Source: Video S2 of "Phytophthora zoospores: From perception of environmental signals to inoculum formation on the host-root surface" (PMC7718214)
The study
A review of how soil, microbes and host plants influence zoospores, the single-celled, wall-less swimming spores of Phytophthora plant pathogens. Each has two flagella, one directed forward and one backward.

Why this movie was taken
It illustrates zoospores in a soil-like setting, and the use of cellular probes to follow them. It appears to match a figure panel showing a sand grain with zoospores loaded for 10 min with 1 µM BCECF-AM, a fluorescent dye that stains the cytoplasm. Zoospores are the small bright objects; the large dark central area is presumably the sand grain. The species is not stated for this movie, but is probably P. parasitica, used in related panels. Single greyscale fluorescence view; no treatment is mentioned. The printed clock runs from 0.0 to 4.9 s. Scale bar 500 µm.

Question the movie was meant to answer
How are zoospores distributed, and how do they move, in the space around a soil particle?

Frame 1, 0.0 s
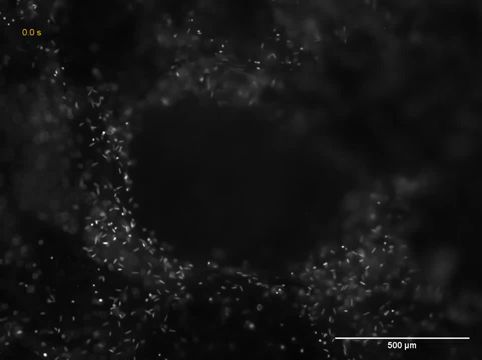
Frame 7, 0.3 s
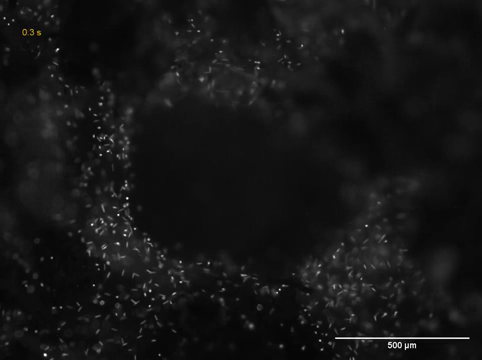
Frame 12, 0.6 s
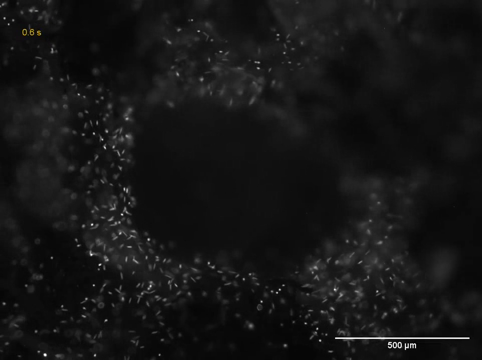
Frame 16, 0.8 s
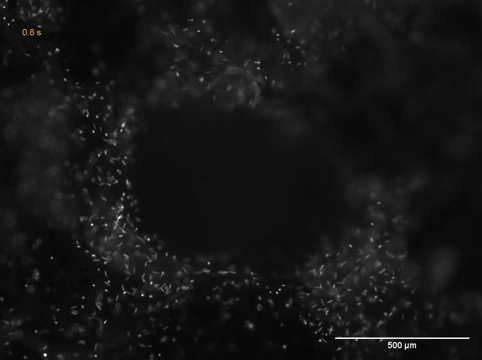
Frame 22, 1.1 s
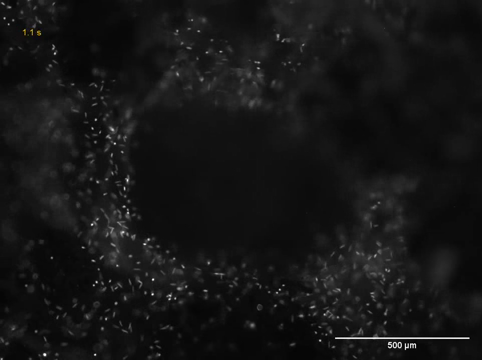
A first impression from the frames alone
A zoospore at rest for over a second starts swimming and comes into focus. Seen: a bright, slightly blurred body holds its place from the start, shifts slightly from about 1.1 s, clearly moves at 1.2-1.3 s, is about 30 µm away by 1.5 s and is sharp at 1.6 s. A dim disc beside it and the ring stay fixed, so drift or flow is unlikely. Known: stops of P. parasitica in open water average 0.37 s, so this rest is unusually long. Inference: some still cells are a reversible resting or loosely held state and not cysts, so counting still cells as settled would overestimate encystment.

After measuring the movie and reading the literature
A still, very bright swimming spore starts moving
Near a sand grain, one unusually bright body stays put for about a second and then travels slowly and steadily for over 300 µm, a pause-and-restart of a kind already known in these spores, though longer than their average stop.

What could not be tested comes first. The body was already still when the movie began, so its total rest is unknown. Flagella and cell wall are invisible, so why it rested, and whether it was held, cannot be said.

Phytophthora zoospores must choose between swimming on and settling as walled cysts. The first reader saw one body lie still and then swim, and argued that still cells are not all cysts.

The event is real in the one body named. The file holds 50 distinct images, about ten per second. The body stayed within 1.7 µm of its mean position until 0.8 s and within 4.8 µm until 1.18 s. It began to creep at about 0.9 s and was 31 µm away at 1.5 s. Blur and brightness were flat during the rest, which argues against swimming along the viewing axis. It is followed in every distinct image, and only the faint disc already beside it remains.

It then travels almost straight for another 310 µm at about 94 µm/s. An early, wide estimate suggested a weak rightward drift of 28 µm/s. With the body itself excluded, 33 nearby swimmers average -6 µm/s in x, 16 going left and 16 right, against its +84. Flow is therefore unlikely, though no passive particle was available to follow, and a second paused cell left rightward at nearly the same moment.

The body is unusual: the brightest of 703 mover tracks, and only 107 of 788 straight tracks are slower. It may be an undivided or doubled zoospore, so it is weak evidence about ordinary cells. One other cell in this movie clearly jitters for 0.9 s and swims off. In the root movie, 2 of 8 inspected hits pause for about 0.7-0.8 s and leave. The open-water movie gives none in 17 tracks, all too short to decide.

The comparison with a 0.37 s average is weak: that is mean time below 111.5 µm/s, from a two-exponential distribution that includes longer stops. Long tumbles are published for other species. Work on P. parasitica calls slow cells only potentially encysted, while a potassium study reads low speed as encystment. The source figures and the passages read do not report the event.

What stands is one confirmed pause and restart, a further case of known stop-and-go swimming. A separate long-rest class, or a bias in cyst counts, is untested.

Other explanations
1. Oversized or clumped body (undivided pair, two stuck cells) rather than a normal zoospore: about 45%, compatible with the best explanation. For: brightest of 703 mover tracks; slow, 107 of 788 straight tracks are slower than 94 µm/s (a check gave 20% at or below 100 with a stricter length). Against: no two parts resolved; uneven dye loading or focus would also do it.
2. Passive body freed and carried by flow: about 8%. For: slow, steady; cell B left rightward within about 0.2 s of A; a wide box gave a rightward mean of 28 +/- 13 µm/s, but that box may include A's own track. Against: with A excluded, neighbours within 20, 30 and 45 px average -66 +/- 36, -22 +/- 30 and +6 +/- 20 µm/s in x in images 15-30, and -21 +/- 30, -6 +/- 21 and -26 +/- 15 in images 30-49. No truly passive tracer was found, so very local or depth-limited flow is not excluded.
3. Pushed or towed by another cell: about 7%. A small cell is near it at frames 29-36, but A moved before and long after.
4. Swimming along the viewing axis before 1.2 s: about 4%. Blur and peak constant to about 4% and 2%.
5. A second cell passed over a stationary one: <2%. Only the dim disc present from the start remains.
6. Compression artefact: cannot make a 300 µm path.

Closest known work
NEAREST: PMC9068220 (opened): P. parasitica in water, running and stopping split at 111.5 µm/s; stop times fit a sum of two exponentials, mean 0.37 s; cites P. palmivora stopping momentarily. Same: stop then swim. Differs: open water; 0.37 s is mean time below a speed threshold, not full rest, and A's later 94 µm/s would itself count as 'stopping'. Fig. 2F was not viewed, so how rare about 1 s is remains unknown.
PMC11554144 (opened): four other species; tumbles typically within a second, lengthened to semi-permanent tumbling by glutamate. Same: long non-travelling spells in live cells. Differs: chemical trigger, no grain.
PMC7409359 (opened passages): P. parasitica aggregates; below 7 µm/s cells are 'motionless and potentially encysted'. Same: non-travelling cells treated as not necessarily cysts. Differs: no single rest-to-swim event in the passages read.
PMC10692603 (opened passages): near potassium, P. parasitica cells of low mean speed are taken as deflagellated, encysted forms. Relevant to the counting worry, but under high potassium; no restart in the passages read.
LEFT AS NEW: one pause of at least 0.8-0.9 s with full restart among sand grains, in an unusually bright body.

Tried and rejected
A first tracker without a path prior jumped to the ring after frame 33; replaced by one seeded by eye. Automatic rest-to-swim searches gave 20 hits here and 82 in mmc3; montages show many are fixed dots from which the linker hopped onto a passing swimmer, so no rest distribution, rate or second class is claimed. My first flow estimate (+28 +/- 13 µm/s) used a wide box that could include A; repeated near A with it excluded, the rightward drift disappeared.

